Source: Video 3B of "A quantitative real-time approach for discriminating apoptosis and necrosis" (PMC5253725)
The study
The authors build a human U251 cell line carrying two fluorescent reporters, treat it with various drugs, and film single cells to test whether forms of cell death can be told apart live.

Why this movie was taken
It follows cells given CCCP (5 µM), a mitochondrial uncoupler, by confocal time lapse. The cells stably express a soluble caspase sensor, ECFP-DEVD-EYFP: active caspases cut the DEVD linker, energy transfer (FRET) between the two fluorophores is lost, and the ECFP/EYFP ratio rises. They also carry Mito-DsRed (mitochondria), which does not appear to be shown here. This single panel appears to be the ratio image, in false colour from 0 (magenta) through blue, green and yellow to 2 (red); imaging was set so that untreated cells average about 0.5. The stated interval is 15 min; the printed clock (h:min:s) runs from 0:00:00 to 36:30:01. Scale bar 50 µm. The paper does not say how 3A and 3B differ; the ratio view is inferred from the colour bar.

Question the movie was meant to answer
Do the sensor ratio, sensor signal and shape of individual cells change during CCCP treatment, and if so when and in which cells?

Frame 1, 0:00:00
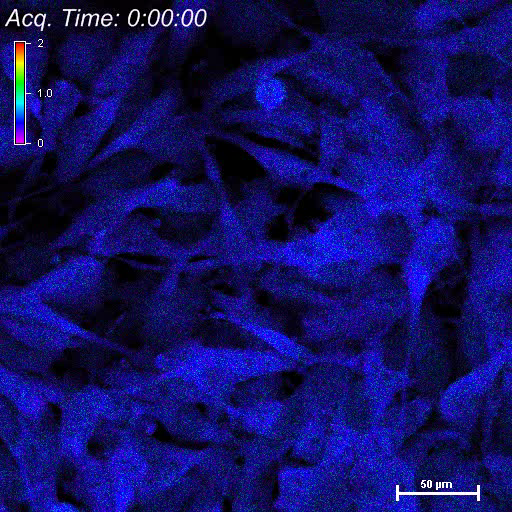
These U251 cells, a human glioblastoma line, each carry a soluble caspase sensor. While its DEVD linker is intact, ECFP passes energy to EYFP and the ratio stays low; executioner caspases such as caspase-3 and -7 cut the linker and raise it. CCCP ferries protons across the inner mitochondrial membrane, collapsing the gradient that drives ATP synthesis. Glycolysis may buffer that loss for a while. From other work, stressed mitochondria can release cytochrome c and activate caspases through the apoptosome, whereas necrotic cells rupture and lose soluble protein. Here, apoptosis should raise the ratio while the sensor is retained, and necrosis should drain the sensor without a prior rise.

At the start, caspases appear silent: nearly every cell sits near the untreated value of about 0.5, far below 1. The cells are spread, elongated and overlapping in an almost continuous layer, so adhesion and membranes look intact. Sensor signal differs between neighbours, probably through unequal expression or thickness in the optical section, and dimmer ovals inside some cells are probably nuclei. One compact, round cell reads slightly higher; it could be mitotic, loosely attached or already stressed, and its ratio does not establish caspase activation. Mitochondrial state cannot be read here.

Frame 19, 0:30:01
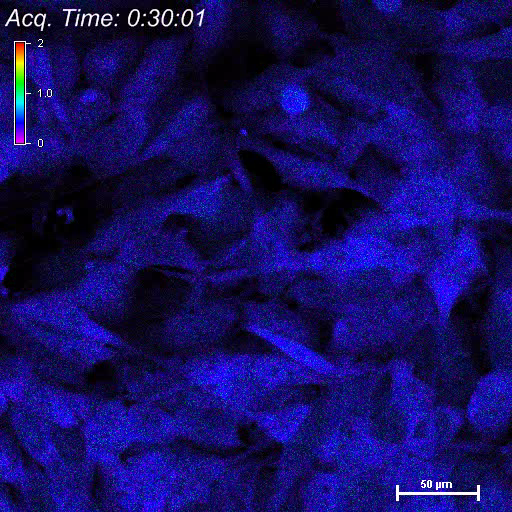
Caspases still appear silent after 30 minutes. The cells remain near the untreated ratio with no convincing rise, and recognisable neighbours keep their sensor, so neither linker cleavage nor membrane rupture is evident in them. CCCP acts on mitochondria within minutes in other work, so the uncoupling has probably begun without yet triggering death; glycolytic ATP may be sustaining these cells, though neither is measured here.

Most of the apparent movement is a shift of the whole field. Within it, the cells make small local adjustments: a triangular gap in the layer narrows as its borders close in, and a tapered cell shows less of its long, thin process. Ordinary protrusion and retraction could explain both, as could a slight focus change. The round cell stays round and only slightly above its neighbours in ratio. It shifts along with them, which weakens the idea that it is loosely attached, while mitosis or early stress remains possible.

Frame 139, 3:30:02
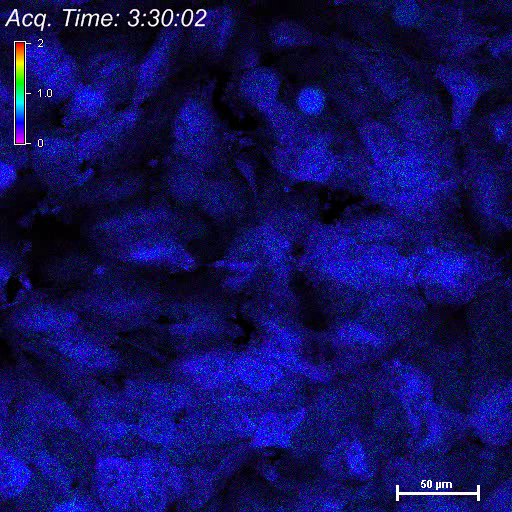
Caspases still appear silent after three more hours, but the cells are changing shape. Nearly all remain close to the untreated ratio, with no cell rising toward 1, and the cells that can be followed keep their sensor, so neither linker cleavage nor rupture is evident. By about 2 h, the tapered cell at right has drawn in its long process and become blunt, and the slender spindle cell near the centre has become shorter and broader. More cells now look compact with softer outlines, while the triangular gap has closed and the central gap has narrowed and turned ragged.

Falling ATP probably weakens actin turnover and adhesion, so cells pull in their processes; ordinary migration or a focus drift that softens edges could contribute. The small fragments in the gaps may be retraction remnants or debris, and do not by themselves show blebbing.

The round cell has stayed round, with its ratio only slightly raised, for 3.5 h. That makes normal mitosis less likely, though a stalled division or lasting stress still fits.

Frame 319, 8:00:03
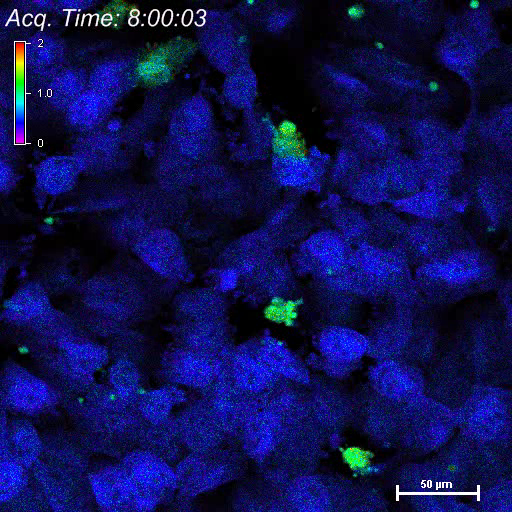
Caspases have now switched on in a few cells, and these die in an apoptotic pattern. The first, near the lower right, shows a slight ratio rise while still broad at about 5.5 h. Half an hour later it is blebbed at about 1 or higher, by 6.5 h it is shrunken, and at 8 h it is lobed but still full of sensor. Three more clear cases appear between 7 and 8 h, besides bodies at the upper border. One, at upper left, remains fairly spread, and the central one, broad with a raised ratio at 7.5 h, is compact and blebbed at 8 h, suggesting that linker cleavage precedes collapse.

Such abrupt, cell-by-cell switching fits mitochondrial permeabilization feeding caspase activation, though cytochrome c is not imaged. CCCP-driven acidification could dim EYFP and mimic cleavage, but should affect neighbours too, and most stay near 0.5. Scattered high-ratio particles are probably apoptotic fragments.

The round cell is still in place at 7.5 h, its ratio only slightly raised, and is gone at 8 h as a high-ratio body appears nearby. It may be part of that body, or a spread neighbour may have collapsed there, opening the new gap.

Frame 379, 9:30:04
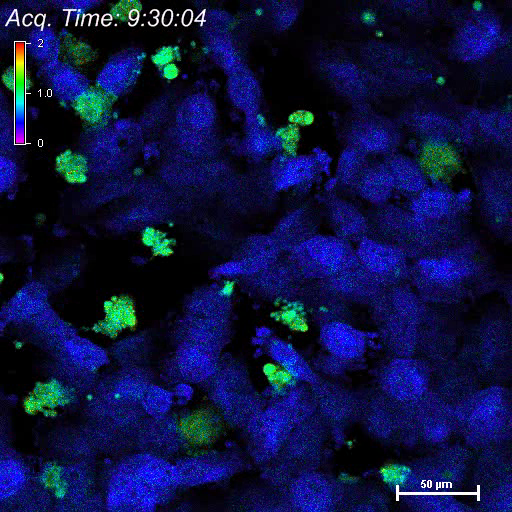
Caspase activation is now spreading through the population, still cell by cell: high-ratio cells and bodies have risen from about five to roughly fifteen, while many touching neighbours remain near 0.5. Several cells show the order of events. One left of centre is still broad at 9 h with its ratio already rising, and half an hour later it is a compact, blebbed body beside an open gap. The cell below the central gap collapses similarly between 8.5 and 9 h. This strengthens the idea that linker cleavage comes before collapse, with each cell committing within about 30 minutes.

In other work, caspase-3 cleaves ROCK1, driving the actomyosin contraction behind such blebbing. Apoptosome assembly needs ATP or dATP, so glycolysis is probably still supplying enough; differing Bcl-2 family levels could explain the staggered timing.

The central dead cell keeps its sensor for at least 1.5 h, so its membrane has not visibly ruptured. No cell clearly loses sensor without a ratio rise, as primary necrosis would predict.

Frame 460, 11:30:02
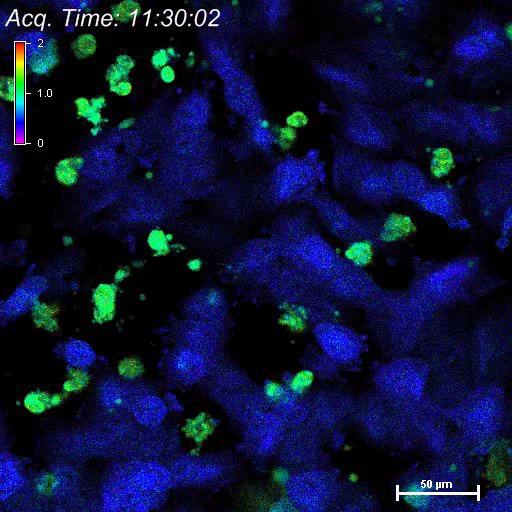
Caspase activation keeps recruiting cells one by one: high-ratio cells and bodies rise from about fifteen to roughly twenty-five, while many neighbours stay near 0.5. Two touching cells right of centre repeat the sequence: both have high ratios at 11 h while still broad, then are compact beside a new gap at 11.5 h. As such cells contract, their sensor signal strengthens, as expected if retained protein is concentrated, though rounding into focus would add to this.

Older corpses change more slowly. Several lobed bodies become smoother and rounder over one to two hours, perhaps as blebs retract or separate and actomyosin tension falls. Most retain sensor, so membranes probably still hold; the central corpse looks smaller and dimmer, through fragmentation, early leakage or focus.

The elongated low-ratio mass left of the central gap is probably a stack of about three cells rather than one: the companion Mito-DsRed recording of the same field outlines separate mitochondrial rings along it. A high-ratio fragment at its tip fades into a diffuse patch. This could be engulfment by the living cell there, but overlap in depth is equally possible.

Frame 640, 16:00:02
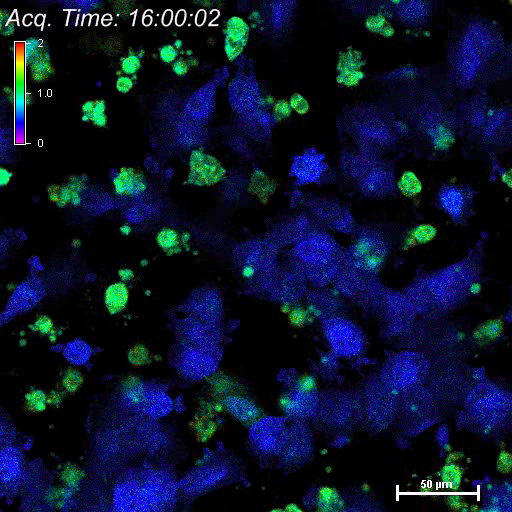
Caspase activation continues cell by cell, taking high-ratio cells and bodies from about twenty-five to roughly thirty-five, while many cells stay near 0.5. The order holds again: a cell right of centre is still broad at 13 h with its ratio already raised, compact at 13.5 h, then smoother and rounder. Near the lower centre, a stretched cell reads about 0.9 over its core and 1.3 around it at 16 h, so it has probably just begun cleaving its linker, with the nuclear sensor lagging behind the cytoplasmic.

Contraction can also occur without detectable caspase activity. The ruffled central cell rounds up between 15 and 16 h and its neighbour to the right by about 14.5 h, both at ratios of 0.6-0.7. Failing adhesion or low ATP could explain this; retained sensor argues against rupture.

Two corpses right of centre become dimmer, lower-ratio patches over spread cells, suggesting engulfment, though signal overlap remains possible. One upper-left corpse collapses to a wider, faint ghost by 15.5 h and has nearly vanished at 16 h. The ghost stays in place, and in the companion recording its Mito-DsRed outlasts the sensor, so late membrane leakage fits better than drift. The large left-central corpse still holds sensor.

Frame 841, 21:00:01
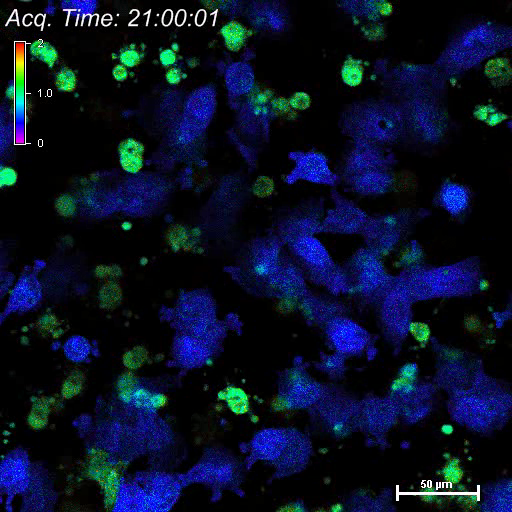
Caspase activation continues in a few more cells, while more of the older apoptotic corpses lose their contents. The stretched lower-central cell is a compact, blebbed body by 16.5 h, confirming that its intermediate ratio marked early linker cleavage. A cell to its right stays near 0.5 until 18.5 h, then is high-ratio and contracted at 19 h. At lower left, another cell is still broad at 21 h with its ratio already raised.

Several corpses retain sensor for hours, then lose most of it within about an hour: the large left-central corpse between 17 and 18 h and the one above centre between 19 and 20 h. Because high ratio precedes this loss, secondary necrosis probably explains it: without phagocytes or ATP for repair, dead membranes eventually leak. In the companion recording the corpse above centre loses about two thirds of its sensor signal between 19 and 20 h but only about a quarter of its Mito-DsRed, which favours leakage of soluble protein over detachment or drift out of focus.

The ruffled central cell and its round neighbour keep both sensor and low ratio, so contraction has not committed them to caspase activation for at least five hours.

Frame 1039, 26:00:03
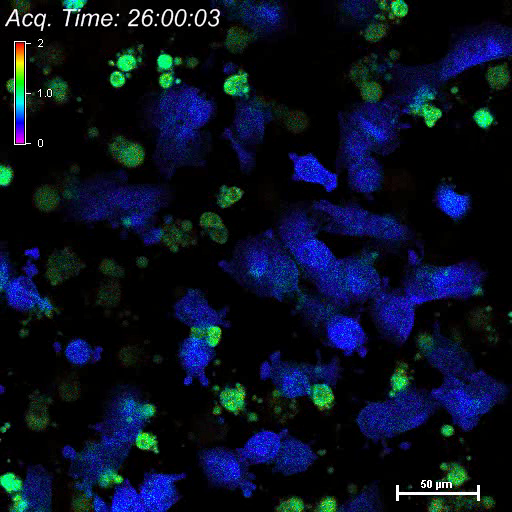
Caspase activation continues cell by cell into the second day, striking at least seven more cells while many neighbours stay near 0.5. The lower-left cell with the raised ratio collapses by 21.5 h. Near the lower centre, another is still broad but high-ratio at 23.5 h, lobed by 24 h, then rounder.

One cell at upper centre reverses the usual order: already round at a low ratio by 21 h, it becomes high-ratio around 23.5 h and later blebs. Rounding can therefore precede caspase activation, perhaps through earlier energy or adhesion loss, but does not compel it: the ruffled central cell and its round neighbour remain contracted, low-ratio and full of sensor about ten hours on.

Left of centre, a high-ratio body appears by 25 h between two low-ratio cell masses. A middle cell probably died alone, so contact does not obviously spread death.

Several upper-left corpses dim further, consistent with late secondary necrosis; no cell I can follow loses sensor without a prior ratio rise.

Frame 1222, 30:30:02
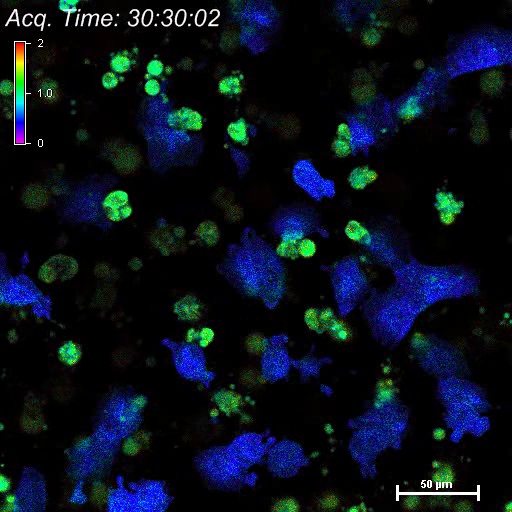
Caspase activation now gathers pace: at least ten more cells become high-ratio in 4.5 h, breaking up the central cluster. Falling survival proteins such as Mcl-1, or prolonged energy stress, may be bringing more cells to threshold together; neither is measured here.

Contraction at a low ratio increasingly looks like a delay rather than an escape. The isolated compact cell at right switches by 27.5 h and blebs by 28 h. The round lower-left cell and the one below the central cluster hold near 0.5 at 28 h, then show raised ratios at 29 h. The ruffled cell above the cluster still holds out. Caspase activation therefore follows early rounding by hours in some cells, whereas spread cells elsewhere usually cleave the linker as they collapse.

The bright corpse at upper right dims between 28 and 29 h but leaves a faint body in place, favouring secondary necrotic leakage over detachment. I still see no convincing primary necrosis.

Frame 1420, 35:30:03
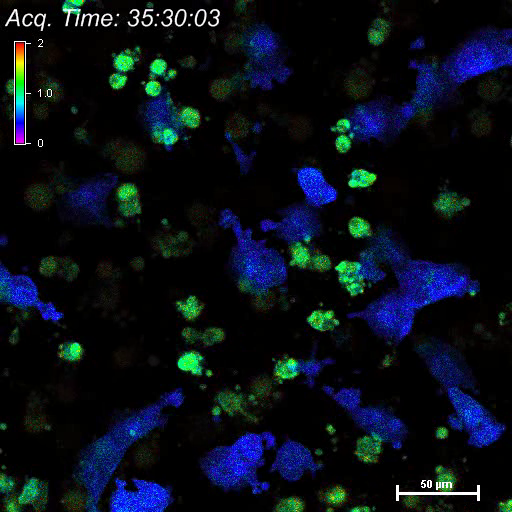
Caspase activation continues but slows: I can follow about five new cases in five hours, so the faster recruitment I reported last time was not sustained. The compact cell left of the lower centre reads intermediate at 32 h and is a high-ratio, contracted body by 33 h. Two central cells switch and bleb in that same hour, and the lower-left edge cell after 34.5 h. A small star-shaped piece beside one corpse stays near 0.5, so its cytoplasm is probably sealed off from the active caspases.

Survivors still remodel. The long lower-left cell stretches out a tapered process, and one at right becomes a spindle. They probably retain enough glycolytic ATP for actin turnover, which may mark the more tolerant cells. The ruffled compact cell also holds out.

Secondary necrosis continues: one high-ratio fragment near the centre becomes a faint, wider ghost between 31 and 32 h, and an upper-central corpse dims after 34.5 h. Swelling and leakage fit better than detachment. Primary necrosis remains unseen.

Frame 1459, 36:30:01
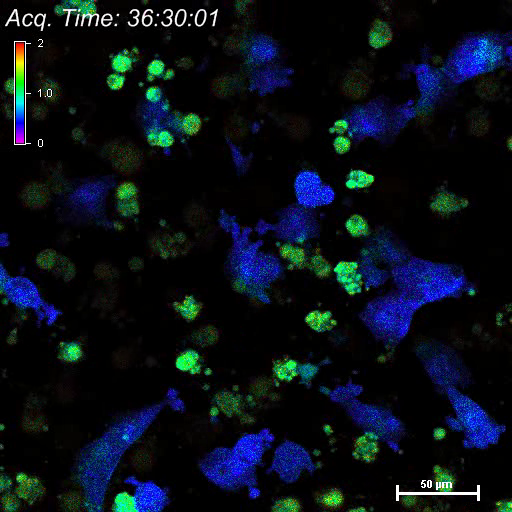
Caspase activation is still claiming cells as the movie ends. At the lower-left border, a low-ratio mass resolves into two: one part is high-ratio and compact by 36 h, while its touching partner contracts but stays near 0.5. The lower-left edge cell that switched earlier becomes lobed as its ratio climbs further.

The star-shaped piece, which kept a living-cell ratio for about three hours against its high-ratio neighbour, rises to about 0.8 at 36 h and 1.15 at 36.5 h as its points retract. It is therefore now cleaving its own sensor, either as a fragment whose own caspases have switched on or as a small separate cell; slow entry of caspases from the corpse is also possible.

In the upper-right cell, a raised patch appears as it shortens. Soluble sensor should mix quickly, so an overlapping apoptotic body is more likely than early cleavage; the companion recording shows a bright clump containing Mito-DsRed at the same spot.

Seven to nine hours after its neighbours collapsed, the ruffled cell is still low-ratio, now two-lobed. Across the movie, cells under CCCP show asynchronous apoptosis, then secondary sensor loss, with survivors remaining and no convincing primary necrosis.

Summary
CCCP collapses the mitochondrial proton gradient, and the sensor reports whether that stress activates executioner caspases. For about 5 h the U251 cells kept low ratios near 0.5, although some had blunted or compacted by 2-3.5 h. The first ratio rise came at about 5.5 h, with three more clear cases by 8 h. Caspase activation then recruited cells one by one, fastest between about 8 and 11.5 h, reaching roughly fifteen high-ratio cells and bodies by 9.5 h and thirty-five by 16 h. It continued more slowly to the end, with a smaller second burst at 26-30.5 h. Many cells raised their ratio while still broad, then shrank and blebbed within about 30 minutes; others had rounded up to 13-17 h earlier. From about 15.5 h, some corpses lost sensor, probably through secondary necrosis. At 36.5 h, low-ratio survivors remained, some extended, but low-ratio area had fallen from about 86% to 12% of the field, through both death and contraction. The companion recording (3A) shows the same field with Mito-DsRed: mitochondria break into more, smaller pieces by 3.5 h, before any ratio rise, as in other cells given CCCP [PMC5346411]. Mitochondrial permeabilization and the apoptosome, which needs cytochrome c and dATP [PMC4691890], probably link uncoupling to caspases, with glycolytic ATP sustaining both apoptosis and survival; neither cytochrome c nor ATP was imaged.

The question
Ratio and shape change clearly, in individual cells at different times. Frames at 0-3.5 h show low ratios with early shape change; 5.5-8 h show the first activation. Frames at 9-9.5, 11-11.5 and 13-13.5 h show the ratio rising before collapse, while 21-24 and 27.5-29 h show rounding first; in tracked cells the ratio roughly doubles, from 0.6-0.7 to 1.25-1.45, in one 30-minute step. Sensor is retained through collapse, then fades from some corpses (15-20, 28-29 and 31-32 h). Most of these leave a faint ghost in place, and in the clearest case Mito-DsRed falls much less than sensor, so leakage fits better than drift or detachment. The movie therefore supports apoptosis followed by secondary necrosis, with no convincing primary necrosis. It answers the question for the cells that can be followed: unfollowed cells may be missed, the displayed 30-minute step hides faster changes, and no untreated control is shown.

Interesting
Rounding and caspase activation can separate. The ruffled central cell contracts by 16 h yet stays low-ratio to 36.5 h, its right-hand neighbour switches 13 h after rounding, and the round lower-left cell about 17 h after. Energy or adhesion failure may act independently of caspases. The separation is fairly certain, the cause is not. Imaging an ATP sensor and actin, with and without a caspase inhibitor, would test it.

Corpses differ greatly in how long they hold sensor. The left-central corpse dims by 17.5 h, while an upper-left cluster appears bright from 16 to 36.5 h. Pannexin, gasdermin E or NINJ1 activity might set membrane lifetime; in other cells, caspase-cleaved pannexin-1 speeds ATP loss within about 2 h of caspase-3 activation [PMC7556867]. I am moderately sure, because identities and focus are imperfect. Z-stacks with a membrane-impermeant DNA dye, then knockouts, would test it.

Survivors still remodel: the long lower-left cell extends a process late. They may be more glycolytic or have more Bcl-2 or Mcl-1, or CCCP may have lost potency. The remodelling is clear, the tolerance speculative. Renewed dosing, 2-deoxyglucose and single-cell ATP and membrane-potential imaging would separate these.

